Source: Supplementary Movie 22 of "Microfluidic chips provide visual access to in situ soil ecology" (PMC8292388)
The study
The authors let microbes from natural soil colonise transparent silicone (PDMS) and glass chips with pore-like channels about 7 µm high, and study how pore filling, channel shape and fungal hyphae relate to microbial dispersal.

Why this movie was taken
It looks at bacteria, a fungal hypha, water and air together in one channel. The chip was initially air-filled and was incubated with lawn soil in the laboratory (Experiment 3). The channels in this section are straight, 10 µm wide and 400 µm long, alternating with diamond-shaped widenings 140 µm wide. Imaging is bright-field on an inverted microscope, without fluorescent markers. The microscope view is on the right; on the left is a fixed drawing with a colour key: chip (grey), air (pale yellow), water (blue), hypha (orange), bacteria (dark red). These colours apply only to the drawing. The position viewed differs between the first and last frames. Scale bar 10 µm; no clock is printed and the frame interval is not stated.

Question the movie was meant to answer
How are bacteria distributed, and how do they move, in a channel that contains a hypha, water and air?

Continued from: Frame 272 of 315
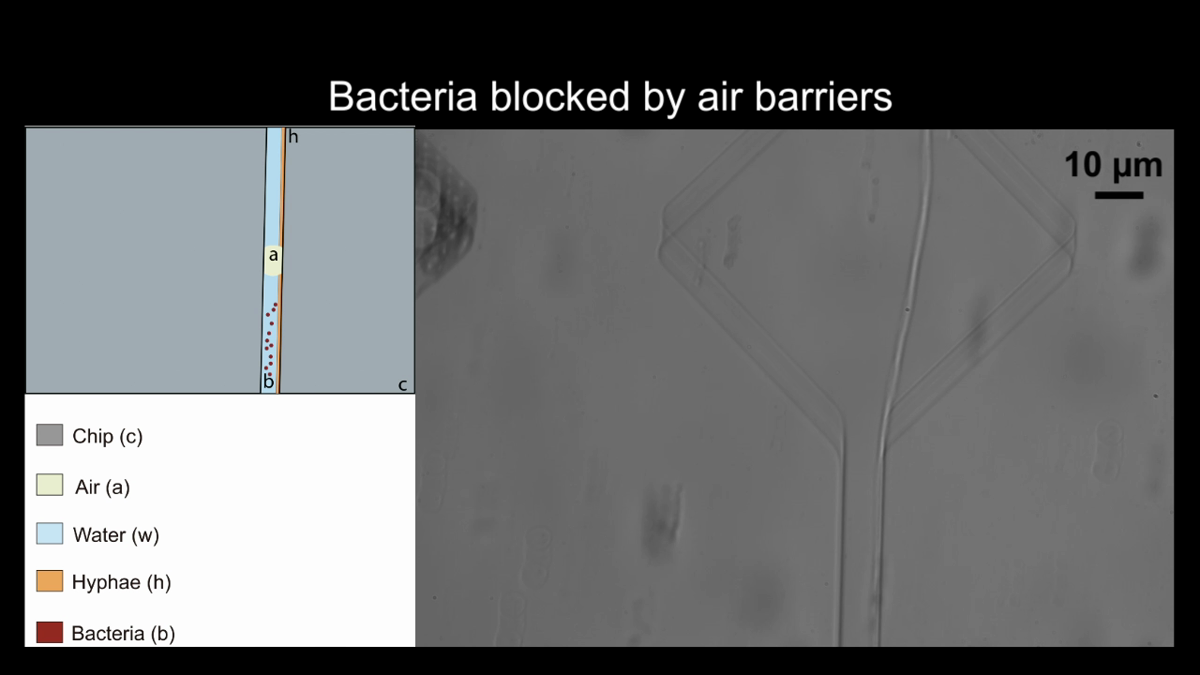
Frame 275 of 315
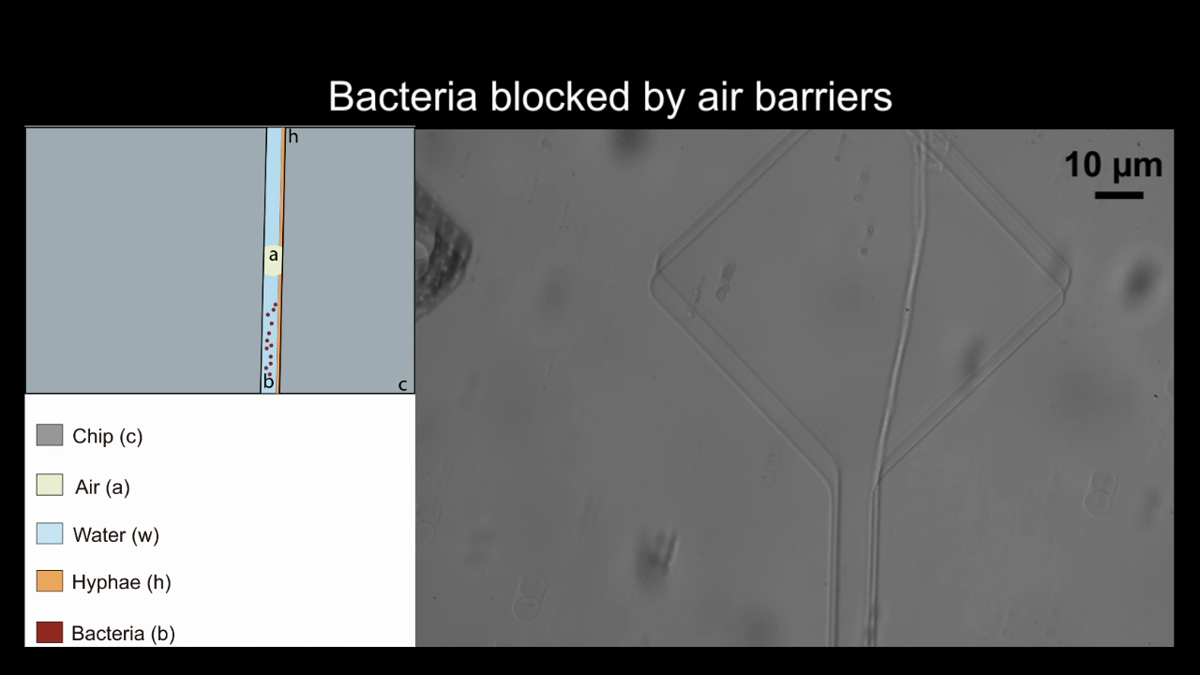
The hypha appears to cross nearly the whole diamond-shaped pore without branching. Its visible course has grown to about 70 µm, and it comes within about 5 µm of the converging far wall close to the opposite outlet. The chip is still moving and shifted both pores together by about 8–10 µm, so this reveals existing hypha rather than growth. The path fits a tip that crossed the open space and was probably then steered by the far wall toward the outlet, though the outlet itself is not yet clear. A faint irregular body beside the hypha there could be attached material or a doubled image of the strand.

The neighbouring pore keeps its dark edge, bright spots and rounded bodies, supporting trapped air with droplets, while the hypha's pore still looks water-filled. The few small bodies within the hypha's pore outline travel with the chip, so they are probably stuck cells or debris. No swimming group is apparent, but residual blur leaves its absence uncertain.

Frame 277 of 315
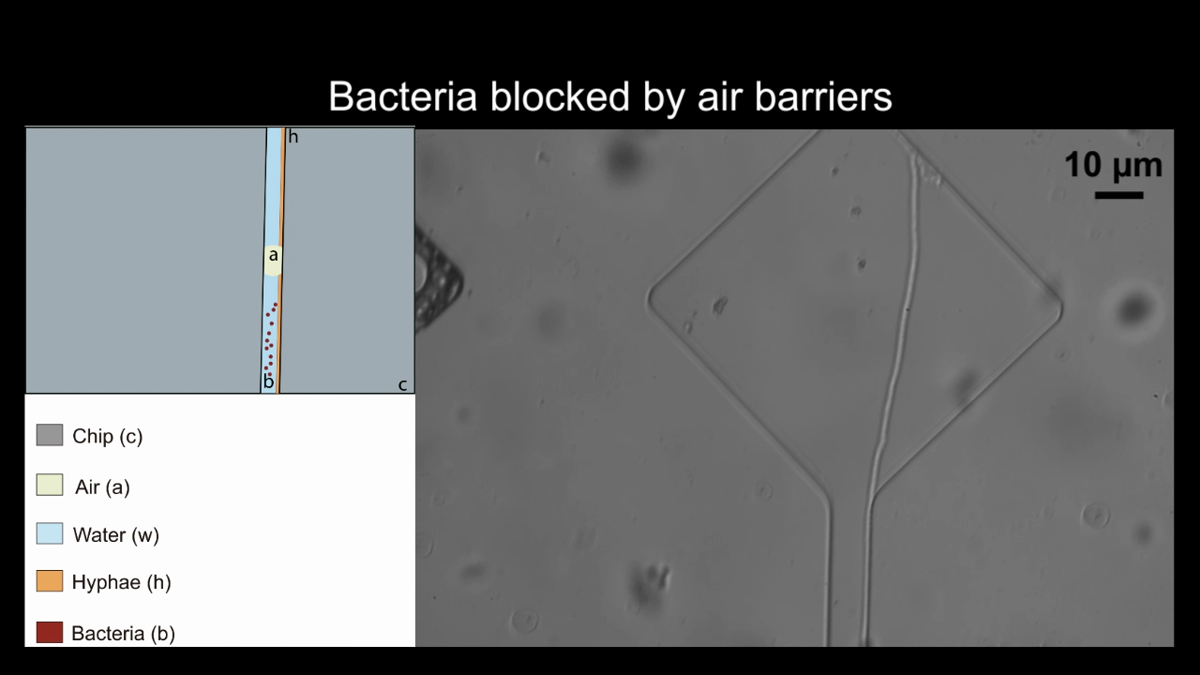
The hypha bridges most of a water-filled pore that holds no visible swarm of bacteria. With the chip nearly at rest, the pore's thin, weakly refracting walls stand out and no meniscus crosses its visible part. The neighbouring pore is now clearly a dark, light-scattering mosaic around a smooth, rounded body, as expected of air lined with condensed droplets. Their uneven filling is therefore firmer, though the hypha's part in it remains a guess.

The hypha stays unbranched and meets the far wall near the outlet. The irregular body in the corner there is a real object, not a doubled image; it could be trapped debris, a cell cluster or hyphal material.

A few isolated specks and a rough clump about 4 µm across have moved only with the chip, by roughly 5 µm, so they are probably stuck. No counterpart of the near-side bacteria is apparent, but the hypha still looks smooth and the specks smeared, so cells that small could be missed until the view is sharp.

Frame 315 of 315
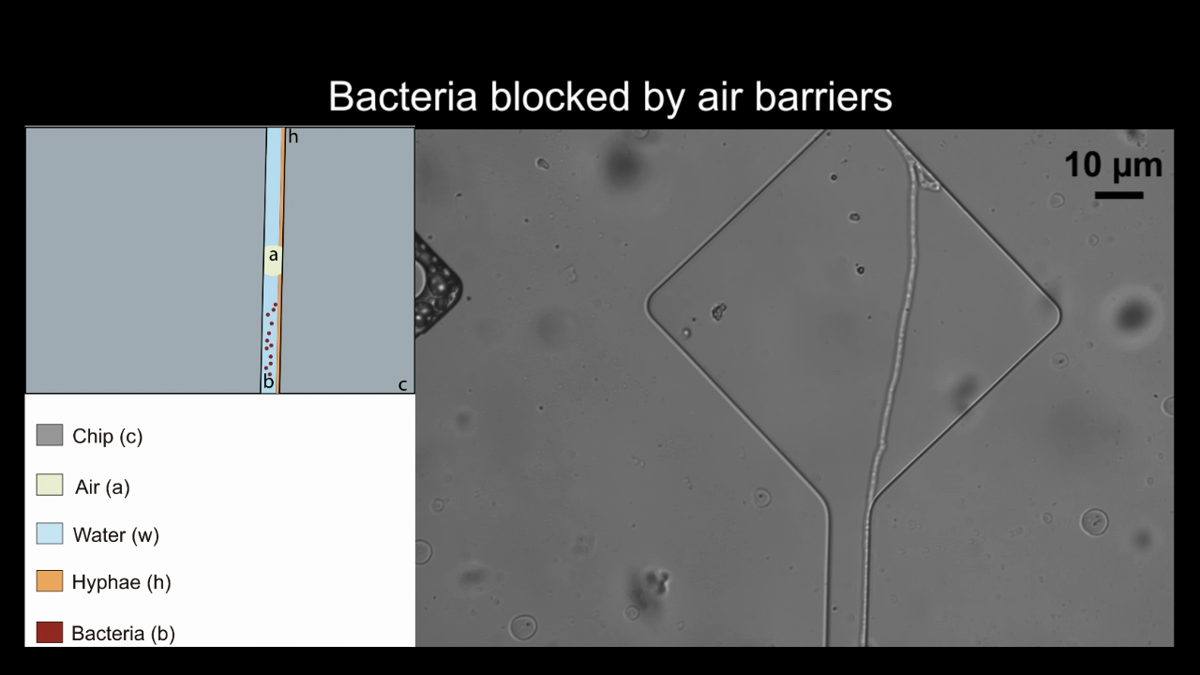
The water-filled pore beyond the air pocket stays free of any visible bacterial swarm, now in a sharp view that is still from about frame 283 to the end. Dots like those in the near-side group, or a cell roaming as one did there, should show here, yet the few specks and the rough clump hold their places without jittering, so they are probably stuck cells or debris. Single out-of-focus cells could still be missed.

The hypha is again beaded along its length, so its smoothness in the last note was only blur. Its beads do not travel and its path does not lengthen, so neither surface traffic nor growth is visible. The wedge-shaped body between hypha and wall also stays put; it could be debris or a short side branch. The neighbouring pore keeps its droplets unchanged.

The movie thus shows bacteria on one side of the air and no comparable group on the other, despite a hypha linking them. This fits an air barrier, probably with too little film on the hypha to carry cells. The only visible approach was a single roaming cell that turned back about 4.5 µm short of the meniscus, so no bacterium was seen being stopped by the air itself.

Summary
In this soil-like pore, bacteria depend on connected water, and trapped air can break that connection. The movie prints no clock, so times are frame numbers. In frames 1–230, about twenty bacteria occupied the water on one side of an air pocket 11–12 µm long. Nearly all only wobbled by a few tenths of a micrometre around fixed points, so they were probably attached. One cell roamed: between frames 30 and 59 it crossed the channel and came within about 4.5 µm of the meniscus, turned back, and by frame 129 was at the group's front. It then headed out again, and a faint cell, probably the same one, wandered 9–13 µm from the meniscus until frame 230. The pocket kept its size and place, probably pinned by capillary forces, and about 40 µm of water beyond it stayed free of moving cells.

From about frame 232 the chip was moved in steps, so later displacements are not biological. The hypha leaves the channel into a diamond-shaped pore about 50 µm beyond the pocket and crosses most of that water-filled pore. The still views in frames 246–266 and 283–315 showed no swarm, hyphal growth or moving surface material. The hypha thus linked the spaces physically, without visible bacterial traffic.

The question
The movie answers this partly. Distribution is fairly clear: bacteria form a group in the water on one side of the air, and no comparable group appears in the far channel, seen at the same time (frames 1–230) and again later (frames 246–266), or in the widening (frames 283–315). Single or out-of-focus cells could be missed.

Movement is of two kinds: most cells are held in place, and a lone cell travels about 10 µm to and fro along the channel. Its outward path was nearly straight and then reversed while the pocket stood still, which suggests swimming rather than flow, but no speed can be given without a frame interval. No cell was seen reaching the meniscus or travelling along the hypha. The pattern fits the title's air barrier, but blocking was not directly seen, and late arrival remains possible. In other work, bacteria were found only within liquid films and mostly absent from disconnected water patches [PMC13637486].

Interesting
1. Neighbouring pores of the same shape filled differently: the hypha's pore looks water-filled, while its neighbour appears to hold air and droplets (frames 277–315). The hypha may have helped wetting. The difference is fairly clear, its cause a guess. Test: film filling from the dry state in many pores with and without hyphae.

2. The hypha ran past the air pocket, yet no cells were seen using it. Its film may be thin, broken or hydrophobic (air-exposed hyphae can be hydrophobic and carry bacteria poorly [PMC5081359]), or too few cells may be motile to find it. Confidence is low. Test: label the water, track fluorescent motile and non-motile strains, and compare hydrophilic and hydrophobic hyphae.

3. About twenty attached cells and one roamer shared the same water, and the roamer turned back before the meniscus. If most cells are attached, few would ever test the barrier, so its effect could be overestimated; the turn may be chance or a lack of attraction to air, since gas-permeable PDMS weakens oxygen gradients. The contrast in movement is fairly sure, its cause unknown. Test: timed tracking of many cells near menisci, with oxygen sensing, in PDMS and gas-tight chips.

